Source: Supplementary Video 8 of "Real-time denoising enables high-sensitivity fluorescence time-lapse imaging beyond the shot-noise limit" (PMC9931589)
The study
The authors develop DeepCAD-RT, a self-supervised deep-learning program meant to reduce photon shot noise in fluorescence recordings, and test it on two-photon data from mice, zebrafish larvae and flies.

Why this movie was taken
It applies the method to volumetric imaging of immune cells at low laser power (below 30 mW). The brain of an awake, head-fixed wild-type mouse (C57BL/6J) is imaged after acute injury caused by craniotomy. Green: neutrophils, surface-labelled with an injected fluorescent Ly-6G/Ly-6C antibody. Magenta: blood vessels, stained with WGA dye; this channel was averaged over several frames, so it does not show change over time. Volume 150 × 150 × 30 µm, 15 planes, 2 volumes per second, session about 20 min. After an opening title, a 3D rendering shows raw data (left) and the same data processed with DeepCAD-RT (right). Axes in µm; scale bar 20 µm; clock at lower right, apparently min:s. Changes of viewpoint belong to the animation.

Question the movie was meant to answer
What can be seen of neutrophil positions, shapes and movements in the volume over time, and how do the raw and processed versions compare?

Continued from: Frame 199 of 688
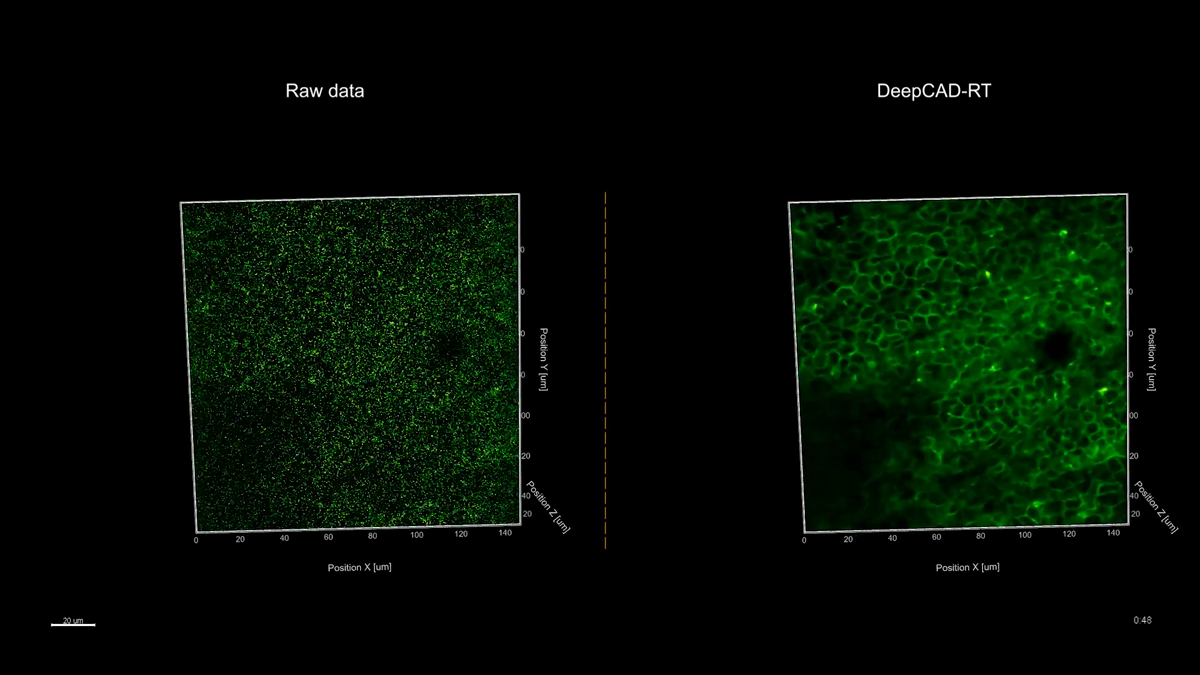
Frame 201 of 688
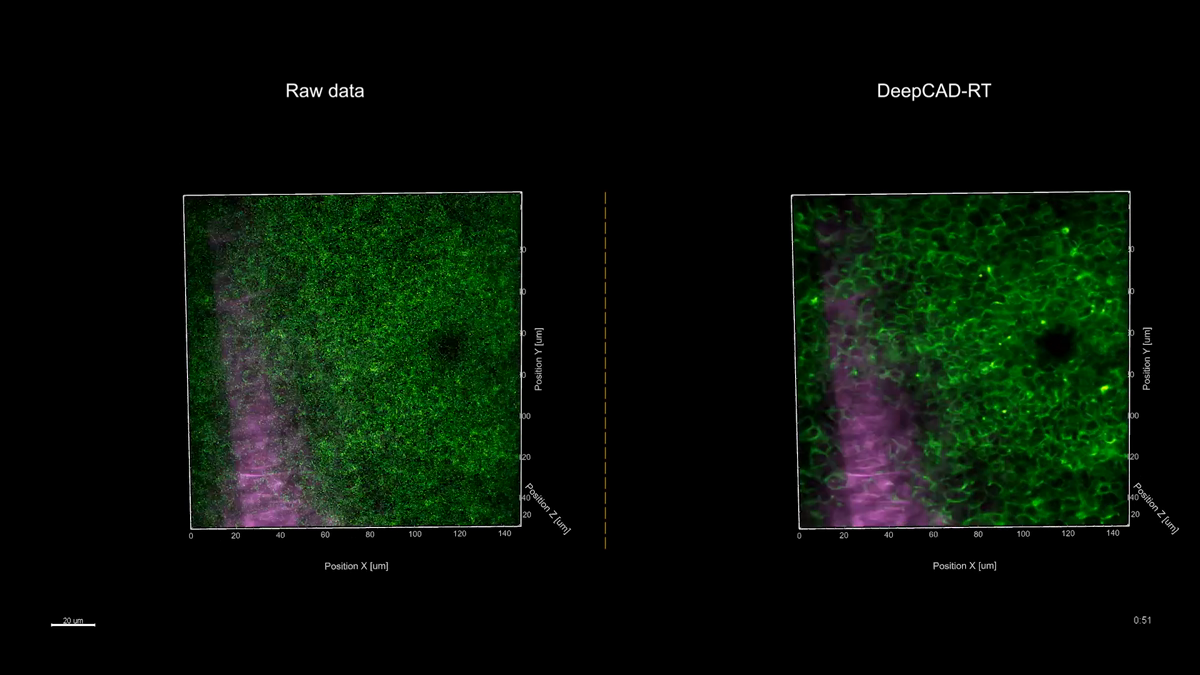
The labelled cells do not visibly move from 0:48 to 0:51. The fixed WGA vessel reappears within a frame while Ly-6G/Ly-6C label fills in across the field, so the view is most likely going back from one layer to many stacked layers. Several bright spots keep their places from the previous layer.

The combined depths clarify the arrangement: labelled rims overlap the vessel at its faint end, while at its bright, 30–40 µm wide end they are much sparser. That end lies largely within the corner that lacked label at 0:46, so the empty area may reflect the sheet thinning beside or over the vessel, or light lost in its blood, as well as the tilted edge I proposed.

The small gap stays dark. It was dark in nearly every layer crossed, most strongly in the layers outside the vessel and more faintly near the lumen's depth, so it spans most of the 30 µm. That favours a vertical vessel or a shadow over a single cell body, though the missing WGA is unexplained. The raw data show the vessel and gap but not the rims.

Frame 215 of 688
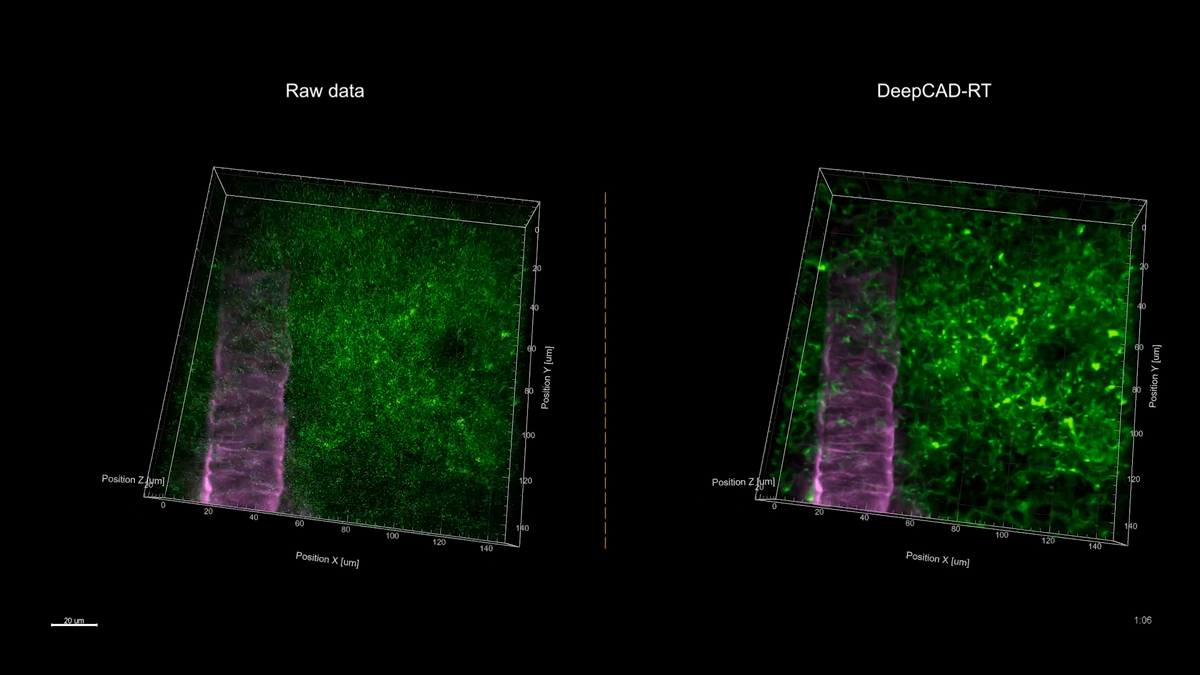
The labelled cells show no clear crawling from 0:51 to 1:06. Up to 0:55 the two WGA walls and the brightest Ly-6G/Ly-6C bodies return together, so the last, deeper layers are being restored. The later tilt moves label and vessel alike, and the bright bodies keep their arrangement.

Restoring those depths shows that the labelled population is layered. The honeycomb of rims spreads across the vessel's faint end, whereas the compact or elongated bright bodies, mostly about 3–8 µm, lie near the lumen's depth in a patch beside the vessel. In the paper's other recordings of mouse brain neutrophils, cells appear as rims with small bright spots on them, so the honeycomb may be crowded neutrophils and the bright bodies either whole cells or the brightest parts of larger, dimmer ones. Macrophages that took up antibody would also look compact and bright.

The gap partly fills as these layers return, because its label-free core was weakest at this depth; the layers above still make it a tall, narrow structure. The raw data show only the brightest bodies faintly.

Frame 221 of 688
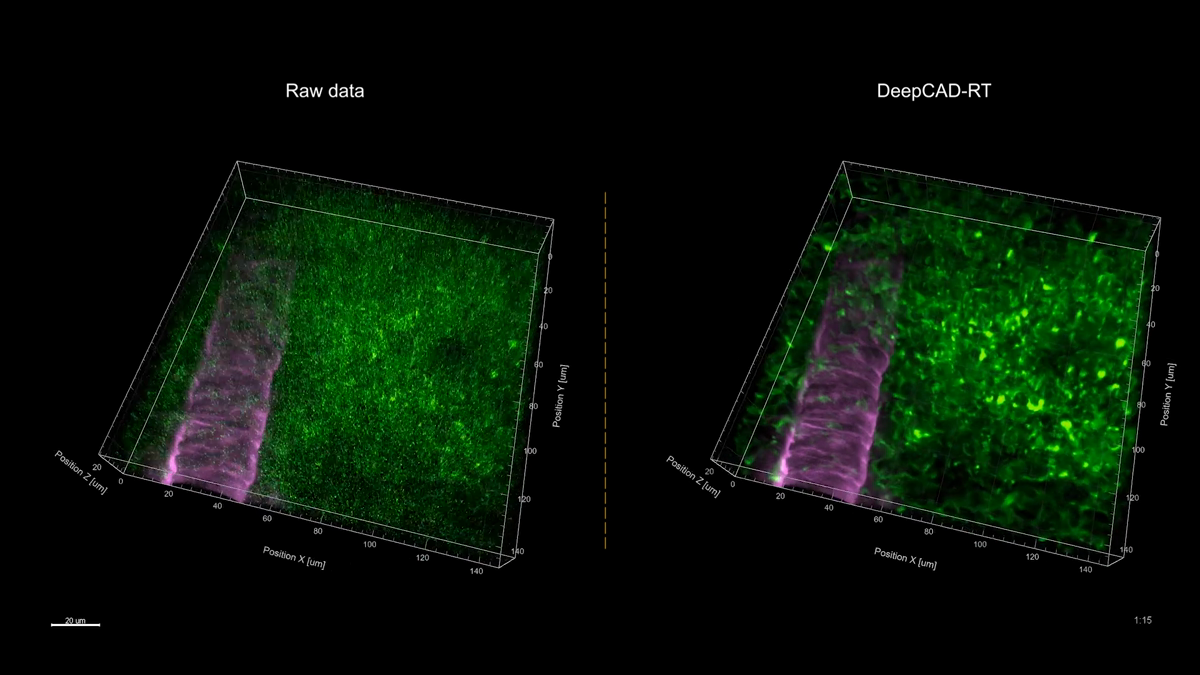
The labelled cells show no clear crawling from 1:06 to 1:15. The brightest Ly-6G/Ly-6C bodies keep their places relative to one another and to the fixed vessel as the view tilts, and at typical crawling speeds they would cover only about 1–2 µm, which the tilt could hide.

The oblique view says more about the vessel. The crosswise WGA bands curve with the wall, converge in places and meet small bulges along its edge, as encircling structures should. Motion during scanning would more likely give straight, parallel bands, so mural cells or wall folds now seem likelier, modestly favouring an arteriole. Neutrophils in other tissues leave mainly through venules, so those beside this vessel, if that is what they are, may have entered elsewhere. The few small labelled patches over the wall do not show crossing.

The unlabelled gap closes over in this oblique view, as a narrow column would once labelled layers no longer line up along the line of sight. Whether it is an unstained vessel or a shadow stays open. The raw data show the vessel and its main bands but few distinct bodies.

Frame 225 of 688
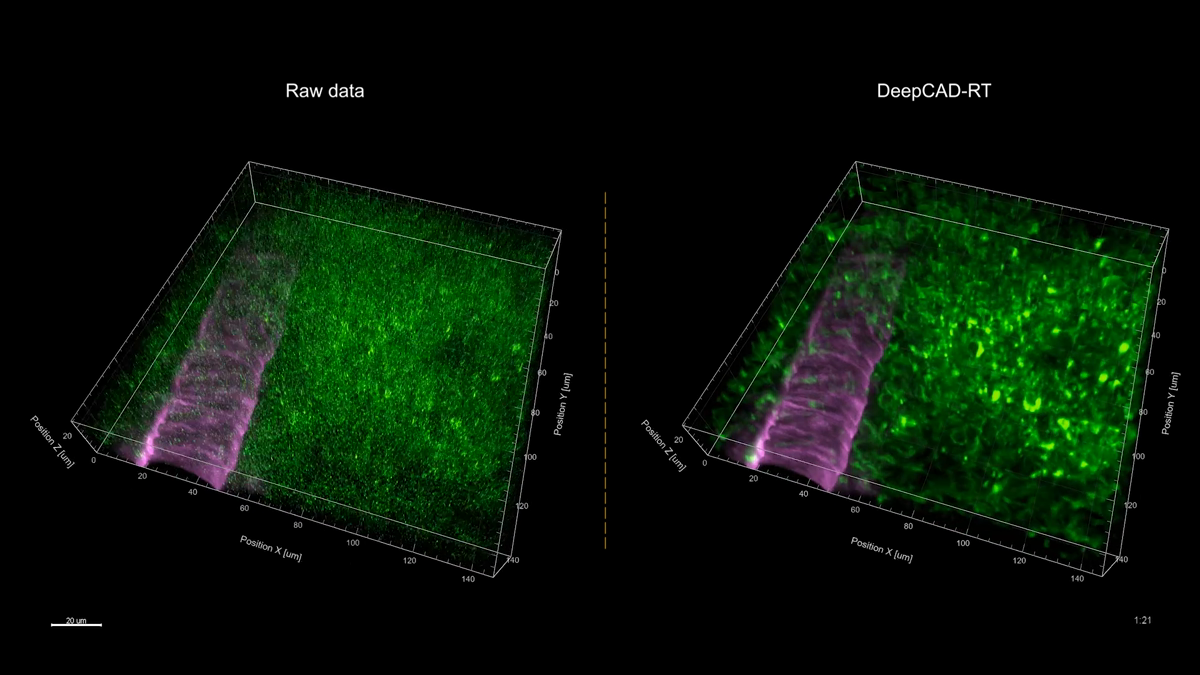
The labelled cells show no clear crawling from 1:15 to 1:21. The Ly-6G/Ly-6C bodies beside the vessel and the small patches over its wall keep their arrangement relative to the WGA bands as the view tilts; typical crawling would cover only 0.5–1.5 µm in this time.

The lower view shows that the vessel is captured only in part. At its cut end the WGA-marked wall forms an arch, rising between the two flanks and apparently open on the opposite side, so the 30 µm volume probably holds one side of the vessel and part of its lumen. This supports my reading that the earlier layers passed from lumen through curved wall to tissue. It also weakens my claim about few held cells, since neutrophils on the unimaged side would be missed.

A bright spot on one flank, where antibody and WGA signals overlap, stays put. It could be a cell held at the wall or an autofluorescent perivascular macrophage. The raw data show the arch, but few bodies.

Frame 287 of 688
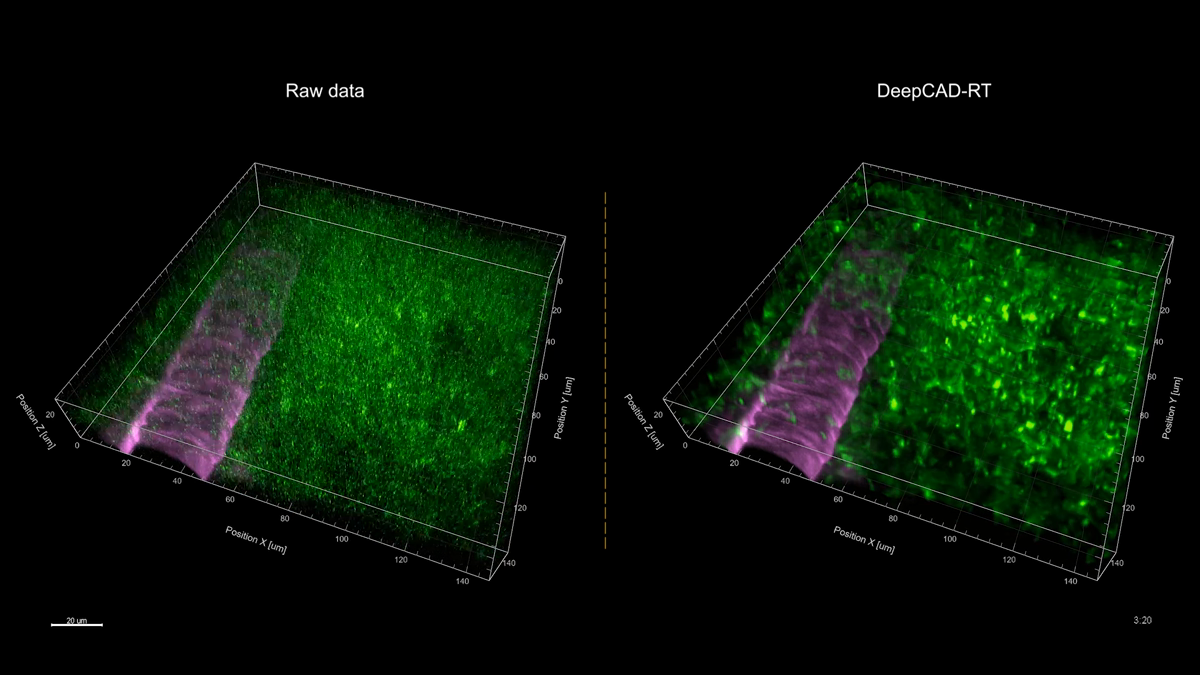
The labelled cells now give the first credible sign of activity. From about 2:00 the view turns only slightly, yet the Ly-6G/Ly-6C pattern still changes. In the tissue close to the vessel's inner flank, one compact body stays anchored while a dimmer extension, faintly present beside it at 1:59, joins it. The labelled length roughly doubles to about 10 µm by 2:33, holds until 3:08, and is short again by 3:20 with the body still bright. A neutrophil extending and withdrawing an actin-driven protrusion could do this in about a minute, but so could a second cell passing beside it. Other bright bodies and the small patches over the vessel wall also rearrange, without a path I can follow confidently.

I earlier treated the fixed vessel as a motion reference, but averaged WGA cannot reveal tissue movement. The label itself is better: the unlabelled gap stays within about 3 µm, visible even in the raw data, and the tissue pattern as a whole shifts by less than 1 µm, arguing against large sideways drift, though depth shifts remain possible. The raw data, averaged over about 25 seconds, also show the body lengthening and shortening, so denoising did not invent it.

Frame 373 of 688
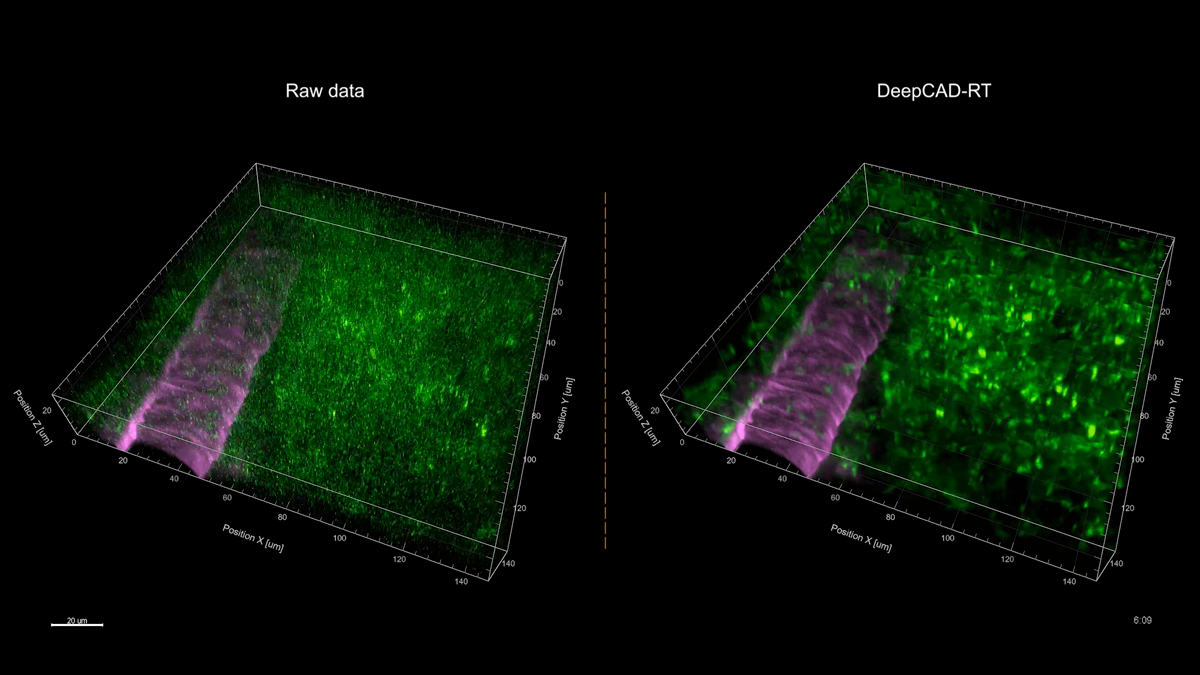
At least one labelled cell now appears to migrate slowly. A bright Ly-6G/Ly-6C body in the tissue well away from the vessel moves farther from it by about 8 µm between 3:20 and 6:09, in small steps that mostly run the same way. The raw data show the same bright body displaced, so denoising did not create its path. From 3:50, another body beyond the unlabelled gap shifts about 6–7 µm the other way, toward the vessel, while the tissue pattern as a whole moves only about 1 µm. Whole-tissue drift would carry both together, so independent crawling is likelier, although local tissue deformation remains possible. About 3 µm per minute is slow for a neutrophil (a median near 8 µm per minute in infected mouse footpad, PMC2645696), which could mean confinement in crowded tissue or searching without a strong guiding gradient; a monocyte is another candidate.

By contrast, the anchored body near the vessel brightens and broadens at 3:50, keeps its place, then fades by 5:41. It may have changed shape or slipped in depth, which weakens my passing-neighbour explanation. No crossing of the vessel wall is shown.

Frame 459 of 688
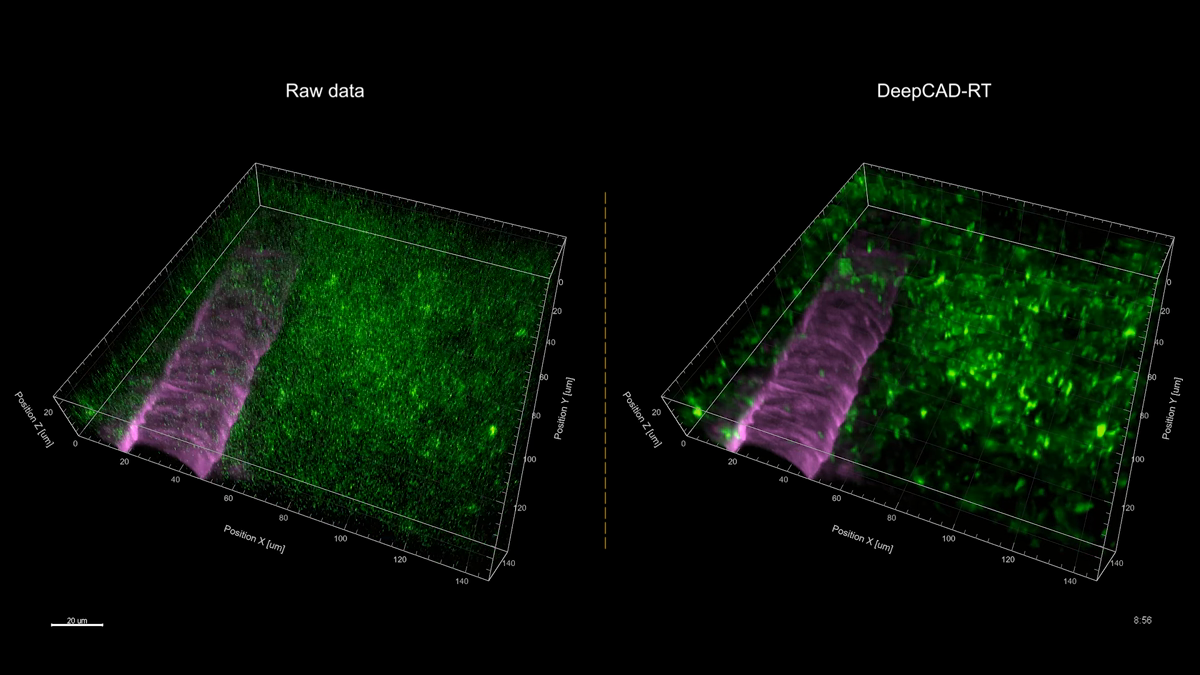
The labelled cell that migrated earlier now slows and lingers. Its compact Ly-6G/Ly-6C body moves only about 3 µm farther from the vessel between 6:09 and 8:56, roughly 1 µm per minute and a third of its earlier speed, while becoming briefly elongated near 7:04 and broader and rounder by 8:30. A neutrophil that pauses to probe and then spreads would do this; an established resident macrophage would normally move less. The raw data confirm the displacement, but not the shape changes.

The body beyond the unlabelled gap turns from its earlier course and covers about 7 µm, mostly along the vessel toward its faint end. The surrounding label pattern shifts only about 1 µm, and not in either body's direction, so the two probably move on their own.

The dimmer label between the bright bodies also weakens across the whole field, the mean antibody signal falling by roughly 15%, in the raw data too, while the brightest bodies stay bright. Photobleaching, antibody shed or taken up, cells leaving, or slow drift in depth could each cause this. A few bodies become bright at the vessel's faint end although label there falls overall, and no path shows cells crossing the wall.

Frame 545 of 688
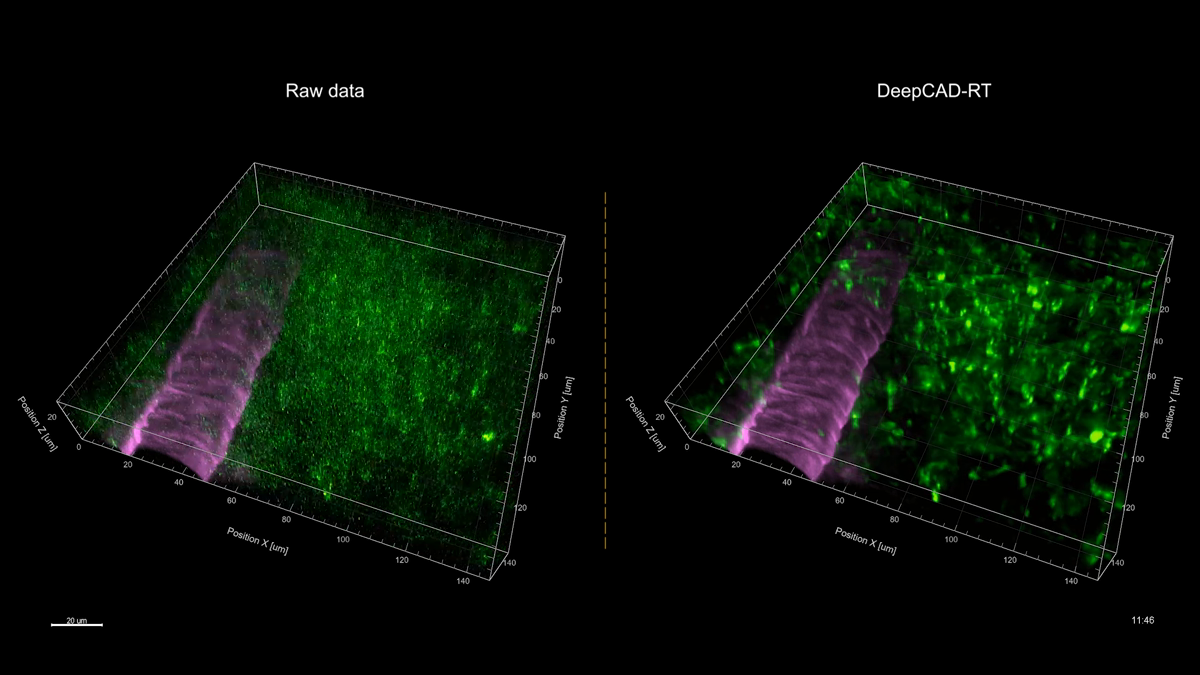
At least one labelled cell now crawls fast, the clearest neutrophil-like behaviour so far. A small Ly-6G/Ly-6C body in the sparsely labelled tissue beside the vessel moves roughly along it, toward the edge of the volume. It creeps about 7 µm between 9:02 and 10:04, then speeds up, covering about 20 µm from 10:20 to 11:22, and nearly stops, stretched to about 7 µm, by 11:46. Near 20 µm per minute is brisk for a neutrophil, more than twice the median in infected mouse footpad (PMC2645696); depth movement in this oblique view makes the figure approximate. Starting slowly, running and stopping suits a cell that polarizes and then meets an obstacle or loses its cue. The averaged raw data show the body along the same path, so denoising did not invent it.

Meanwhile the slow migrator stays within about 2–3 µm and becomes broader and brighter, and several bodies in the central patch hold position. Such differences argue against tissue drift and support independent crawling. Sparse surroundings may ease travel, while held cells may be adherent neutrophils or resident macrophages.

Label between the central bodies keeps thinning together with the rest of the field, through bleaching, depth drift or cells dispersing. Crossing of the vessel wall is still not shown.

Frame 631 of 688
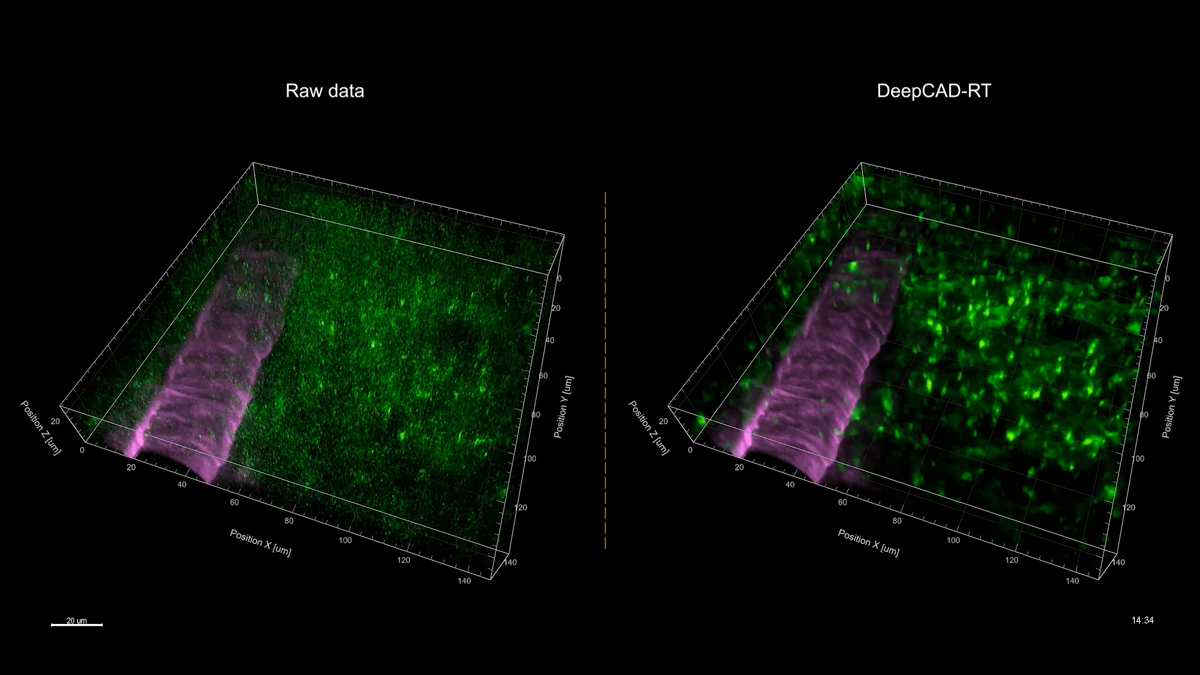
The labelled cells now show more arrest than travel. The fast crawler stays within about 2 µm from 11:46 to 12:12, rounds up, and is lost by 12:40; it may have slipped beyond the imaged depth near the volume edge, so its fate is unknown. The slow migrator holds its place to within about 3 µm until 14:07 while alternating between broad and elongated, as an adherent neutrophil or a probing macrophage could.

Between 14:07 and 14:34 it flattens from a compact body into a dimmer streak about 6–7 µm long, visible in the averaged raw data too. A cell spreading or turning in place would do this. A second bright Ly-6G/Ly-6C body on that far side fades while others nearer the unlabelled gap brighten. The label pattern as a whole shows no jump or sudden loss of likeness over these seconds, so a common shift in depth is not needed, though small ones remain possible.

The weakening of the dimmer label continues slowly across the field, and the gap keeps its place in the raw data. Label along the vessel's outer flank comes and goes, without a visible crossing.

